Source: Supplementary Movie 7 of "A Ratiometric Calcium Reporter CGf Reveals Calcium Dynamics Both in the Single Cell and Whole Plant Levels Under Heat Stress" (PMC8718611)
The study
The authors express CGf, a calcium reporter made of mCherry fused to GCaMP6f, in Arabidopsis thaliana and image cytosolic calcium in leaves and in pollen tubes growing on agar medium, with and without heat.

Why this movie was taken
It follows up a pollen tube that had been heat-stressed (22 to 32°C over 1 min, then 2 min at 32°C) and then left for a 1 h recovery period. One tube is shown upright in a single narrow panel, in greyscale transmitted light with a green overlay. Green is presumably GCaMP6f, brighter when calcium rises; no mCherry colour is evident in the two frames seen. The printed clock runs from 0.00 to 9.24 min over 29 frames, about 0.33 min apart; its zero is presumably the start of this imaging session. No scale is given.

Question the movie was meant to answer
What do the calcium signal and the growth of a pollen tube look like after heat stress and a recovery period?

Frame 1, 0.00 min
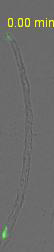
A pollen tube is a single cell that carries the sperm by extending only at its apex, where secretory vesicles add membrane and wall material while turgor pushes the soft tip forward. Work on other growing tubes shows a tip-focused calcium gradient that can oscillate, maintained by entry through plasma-membrane channels and by removal farther back; calcium in turn regulates actin and exocytosis. The reporter's GCaMP6f brightens on binding calcium, so the movie can test whether this tip signal and growth are present about an hour after a brief 32°C stress.

At the start, the tube is intact as a long, gently curved cylinder that leaves the view at its lower end, so the grain is not shown. GCaMP6f is weak at the narrow upper end, where the walls converge; this probably marks the apex with modestly raised calcium. A stronger patch lies along one wall in the rear shank, well before the tube leaves the view. It is more likely cytoplasm of this tube, with locally raised calcium or more reporter, than the grain. Almost no signal shows between the two. Without a visible mCherry reference, brightness also reflects how much reporter and cytoplasm are present. One frame cannot show whether the tube is growing or arrested; advance of the upper end would identify it as a living tip.

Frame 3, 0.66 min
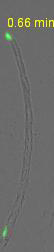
The upper end is very probably raising its cytosolic calcium. GCaMP6f there climbs from barely detectable to a compact, bright cap in about 40 s, in two successive steps, while the shank just behind stays dark. A rise this fast and this confined fits calcium entering through channels in the apical plasma membrane and being pumped into stores or out of the cell before it spreads far back. It supports reading this end as a living apex that can still build a tip-focused signal after heat and recovery.

The patch at the lower end dims somewhat over the same interval, so brighter illumination of the whole field cannot explain the apical rise. Local refocusing or cytoplasm moving into the tip still could. The apex has not measurably advanced, so calcium has changed without resolvable growth so far. One rise could be the upstroke of an oscillation or a lasting increase; a later fall would distinguish them.

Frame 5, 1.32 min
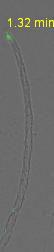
The apex is probably bringing its calcium back down. The GCaMP6f cap stays bright and compact until about 0.99 min, then drops to a faint glow within the next 20 s, though not to nothing. Clearance that quick would fit apical channels closing while pumps move calcium into stores or out across the plasma membrane. The earlier rise now looks like a transient rather than a lasting increase. One rise and fall does not establish a rhythm, and sampling every 20 s could miss faster oscillations.

The lower patch weakens first and is essentially gone by 1.32 min, making steady grain autofluorescence a poorer explanation; a calcium-dependent or moving source fits better. Both ends dim in the last step, however, and the lower walls change in appearance, so a focus shift may exaggerate the fall. The apex still shows no resolvable advance, so this calcium transient is not yet linked to growth.

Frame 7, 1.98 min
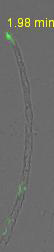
The apex is raising its cytosolic calcium again. GCaMP6f recovers from its dip to a bright cap within 20 s and is high in the next frame too, when a weaker tail reaches a short way down the tube. Apical channels have probably reopened, with calcium or calcium-bound reporter spreading backward before removal catches up. A second rise favours repeated tip transients over a single event, but their rate is not resolved: sibling CGf tubes filmed every 2 s, in a recording with no heating caption, often spike every 8 to 20 s at the tip. Frames 20 s apart may therefore catch different spikes.

The rear shank now lights up too: a faint patch appears at one side by 1.65 min, then brightens across the tube as signal returns nearer the lower end. The stretch between these patches and the apex is dark in each frame, giving no sign of a wave from the tip, although a fast wave could pass between frames. Streaming of reporter-rich cytoplasm remains possible here without mCherry. Local calcium release is likelier, because similar rear flashes in a sibling tube come and go within seconds while mCherry barely changes. The apex still shows no resolvable advance, so renewed calcium signalling is not yet matched by measurable growth.

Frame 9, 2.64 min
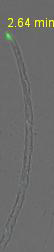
The apex is keeping its calcium raised but unsteady. By 2.31 min the GCaMP6f cap has fallen almost as far as at 1.32 min, to about two-fifths of its 1.98 min brightness, with a faint tail still reaching down the tube. It then partly recovers by 2.64 min as the tail shrinks back toward the cap. Channel entry and removal are probably trading the lead. The two dips are about a minute apart and of similar depth, which hints at oscillation, but tips can spike faster than one frame every 20 s can follow, so this spacing is not a period.

The rear behaves differently: the shank patch fades first, while signal nearer the lower end strengthens as the apex dims, then nearly vanishes as the apex recovers. Opposite changes at the two ends argue against a change in overall illumination and favour separate local sources. Successive local calcium releases could explain the order, as could reporter-rich cytoplasm streaming rearward. The apex still has not measurably advanced, so its calcium is fluctuating without resolvable growth.

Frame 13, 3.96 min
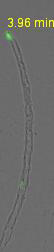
The apex dips in calcium once more, then is found at a moderate level in three successive frames. The GCaMP6f cap weakens by 2.97 min to about the same low level as at 1.32 and 2.31 min, with a faint tail behind it. It refills within 20 s and is compact through 3.96 min, at a little over half its 0.66 min brightness. The tail also accompanied the 2.31 min dip, so calcium or reporter probably spreads backward as the cap weakens, although defocus could look similar. The even readings could be a true plateau or separate fast spikes caught at similar heights, so they do not show whether the tip's rhythm is regular.

The rear shank relights faintly at 3.63 min and shows a patch in the same place at 3.96 min. It was dark during the apical refilling, and the stretch between stays dark in these frames, so a local calcium release, perhaps repeated, or a pocket of reporter-rich cytoplasm fits better than a wave.

The apex still has not resolvably advanced relative to the tube or nearby agar. A steadily growing sibling tube, in a recording with no heating caption, extends by about half its own width each minute, so this tube is probably arrested or very slow, despite active calcium signalling.

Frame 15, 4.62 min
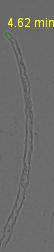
The apex ends its run of moderate calcium with a steep fall. The GCaMP6f cap is only slightly weaker at 4.29 min, then drops within 20 s to a faint glow, the lowest since the movie began and well below the dips at 1.32, 2.31 and 2.97 min. Entry through apical channels has probably nearly stopped while pumps continue to clear calcium. No tail appears behind the cap this time, so the backward spread suggested for the 2.31 and 2.97 min dips is not a necessary part of the decline, and removal at the tip itself fits better. The walls look different near the apex, so defocus may deepen the fall.

The rear patch is gone by 4.29 min, while the apex is still bright, so one drop in illumination cannot explain both losses. The shank walls remain continuous, giving no sign that the tube has burst. A sibling tube filmed every 2 s drops to a dark tip between spikes only a few seconds wide, so this low may likewise be one gap between fast spikes. The apex has not measurably advanced.

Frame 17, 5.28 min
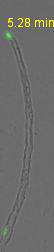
The apex rebuilds its calcium after the lowest reading so far. GCaMP6f at the tip goes from a faint glow to a weak cap by 4.95 min and a brighter one by 5.28 min, so calcium entry has probably overtaken removal again. Recovery of an intact tip shows that the fall was a reversible swing, not a terminal loss of signalling. The speed of the recovery is uncertain, because successive frames could catch different spikes rather than one slow rise.

The rear stays dark while the apex begins to recover, then lights up near the lower end, toward one wall, within the last 20 s. This is the place that was bright at the start, and the shank between stays dark, so a recurring local calcium release fits well; reporter-rich cytoplasm arriving again remains possible. Both ends now brighten together, which weakens the opposite changes suggested at 2.64 min; they look independent rather than alternating. The apex still has not measurably advanced, so calcium recovers without resolvable growth.

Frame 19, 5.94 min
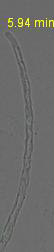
The apex loses its visible calcium signal, the lowest reading yet. GCaMP6f stays bright in the cap until 5.61 min, then disappears within 20 s, so apical entry has probably almost stopped and removal has brought calcium down to a level this movie cannot show; a very weak glow could be lost in the recording. With the glow gone, the tip shows as a smooth, closed dome, giving no sign that bursting released the reporter. Faint signals persist in the mid-shank and near the lower end, making a total loss of excitation unlikely, although a focus shift could deepen the fall.

The rear patch fades first, while the apex is still bright, again pointing to separate control. A very weak patch appears in the previously dark mid-shank at 5.61 min and nearly vanishes afterward, fitting a local release or passing reporter-rich cytoplasm. This low follows the one at 4.62 min by 1.3 min, but with earlier lows 0.7 to 1.7 min apart and one frame every 20 s, the spacing does not reveal the tip's own rhythm. The dome has not measurably advanced.

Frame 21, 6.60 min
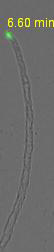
The apex rebuilds its calcium from the deepest trough yet. GCaMP6f at the tip returns as a weak, diffuse glow by 6.27 min, then concentrates into a bright cap by 6.60 min, as expected if calcium entry through apical channels again outpaces removal. This recovery shows that the tip had not burst, and that the lost signal was not permanent bleaching of the reporter.

The low again gives way to higher readings over two frames, as after 4.62 min. That could be one gradual refilling, or two different spikes caught at different heights; sibling tips rise and fall within seconds, so these frames do not show how fast entry restarts. The shank walls just behind the apex also soften by 6.60 min, so a change of focus at the tip may contribute.

The faint mid-shank and lower-end signals disappear as the apex recovers, so brighter illumination cannot explain the rise, and the dark shank gives no evidence of a wave feeding the tip. The apex has still not measurably advanced: the tube can restart its tip calcium signal without resolvable growth.

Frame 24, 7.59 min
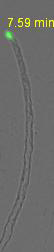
The apex keeps its calcium high, with one shallow dip. GCaMP6f in the cap is nearly steady to 6.93 min, weakens by about a fifth at 7.26 min without fading out, then is brighter at 7.59 min than at any time since the first minute. Apical calcium entry has probably slackened and resumed rather than almost stopping, although deeper, faster swings between frames would not be seen. The strong signal argues against progressive bleaching or a tip losing its ability to signal.

The rear and shank show no GCaMP6f signal, even during the dip, so the apex can fluctuate without a matching rear event in these frames. Dark granules in the shank change arrangement between frames, probably because organelles are still streaming, although focus changes contribute.

The apex has crept forward by less than a quarter of the tube's width since the start, and most of that is a drift of the whole tube and agar. A steadily growing sibling tube would have extended by three to four widths in 7.6 min, so growth here is probably arrested or very slow.

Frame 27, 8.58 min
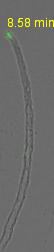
The apex reads lower in three successive frames. GCaMP6f in the cap is only slightly weaker at 7.92 min, clearly reduced by 8.25 min and less than half its 7.59 min brightness at 8.58 min. Calcium entry is probably being throttled back while removal continues, although successively weaker spikes, each caught at a different point, would look the same. The glow shrinks in place without a clear tail, which favours removal at the tip over backward spread. The walls behind the apex are still soft, so slow defocus could contribute.

This low is milder than those at 4.62 and 5.94 min, and milder than the early dips at 1.32, 2.31 and 2.97 min, so the lows differ in depth without a steady trend toward loss of signal. The rear shows no clear matching signal. Shank granules keep changing arrangement, consistent with streaming in an intact cell, yet the apex has not resolvably advanced.

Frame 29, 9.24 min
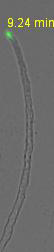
The apex ends the movie by building its calcium up again. GCaMP6f in the cap is only slightly brighter at 8.91 min, then rises clearly to a compact, bright cap by 9.24 min, so entry through apical channels has probably overtaken removal once more. Lows here have repeatedly been followed by intermediate and then bright readings, but three frames cannot show whether one refilling or several spikes lie behind them. The walls near the apex remain soft, as they have been since about 6.6 min, so focus may still affect the cap's brightness. The shank and rear stay dark, giving no sign of a wave feeding the tip, and granules there still rearrange, as expected of streaming in a living cell.

Over 9.24 min the apex gains less than a quarter of the tube's width, most of it shared with drift of the tube and agar. This tube therefore retains reversible tip calcium signalling after heat and recovery while growth is probably arrested or very slow. High-amplitude tip spikes about 17 s apart are known from growth-arrested Arabidopsis tubes (PMC5853864), so this combination is not unusual, and such spikes would be too fast for this sampling. Without its pre-heat record or an unheated control, the movie cannot show that heat caused the arrest.

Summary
The pollen tube is a single cell whose apex normally grows by secretion and turgor, with calcium entering through apical channels and being removed behind them. GCaMP6f reports that calcium here. The apex starts weak at 0.00 min, becomes a bright cap by 0.66 min, and falls to about a third of that at 1.32, 2.31 and 2.97 min, recovering each time. Moderate readings follow to about 4 min. The lowest readings come at 4.62 and 5.94 min, when the glow nearly or completely disappears. A shallow dip at 7.26 min precedes the brightest late cap at 7.59 min, a milder low at 8.58 min and recovery by 9.24 min. Entry and removal probably alternate in dominance, although focus shifts may exaggerate some lows. One frame every 20 s cannot give the true speed or rhythm of these swings.

Local patches in the rear and shank come and go until about 6 min. Cytoplasm between them and the apex is dark in every frame, so no wave is seen, although a fast one could be missed. The tube stays intact, granules keep rearranging, and the apex does not resolvably advance.

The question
The movie answers partly. After heat and about an hour of recovery, this tube still makes a compact, tip-focused calcium signal that repeatedly falls and returns: compare 1.98 and 6.60 min (bright), 4.62 and 5.94 min (low), and 9.24 min (restored). From 0.66 to 9.24 min the apex gains less than a quarter of the tube's width, most of it whole-field drift. A growing sibling tube in another movie of the study, with no heating caption, would gain about four widths, so growth here is probably arrested or very slow. In a movie of a sibling tube during heating, the tip stops advancing and its calcium signal collapses; if this tube did the same, it has regained calcium signalling but not growth.

The movie cannot show whether heat caused the arrest, or whether calcium returned to its earlier pattern: there is no pre-heat record of this tube. The sibling with no heating caption also slows almost to a stop, so arrest on agar need not mean heat damage. Without visible mCherry or a scale, calcium concentration and small growth remain unmeasured.

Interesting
1. The apparent slow, uneven swings may be fast spikes sampled too rarely. Sibling tips filmed every 2 s often spike every 8 to 20 s, each spike lasting a few seconds; thinning one such record to 20 s gives false lows 0.7 to 3.7 min apart. No period stands out above chance here. Confidence is moderate, since this tube could be slower. Imaging every 1 to 2 s would test it.

2. Calcium signals without resolvable growth. Growth-arrested Arabidopsis tubes are known to spike strongly (PMC5853864), and the nearly stopped sibling keeps spiking too, so a lively tip signal is not evidence that growth has recovered. I am fairly confident of the mismatch, not its cause: secretion, wall extensibility or turgor could be limiting. Tracking the apex with secretory-vesicle and actin markers, in heated and unheated tubes, would test it.

3. Rear patches are probably brief local calcium releases. In the sibling, a similar patch flashes within one 2 s frame while mCherry barely changes, which argues against arriving reporter; it occurs without a heating caption, so it is probably not specific to heat. Confidence is moderate, because this tube has no mCherry channel. GCaMP6f/mCherry ratios in z-stacks would settle it.

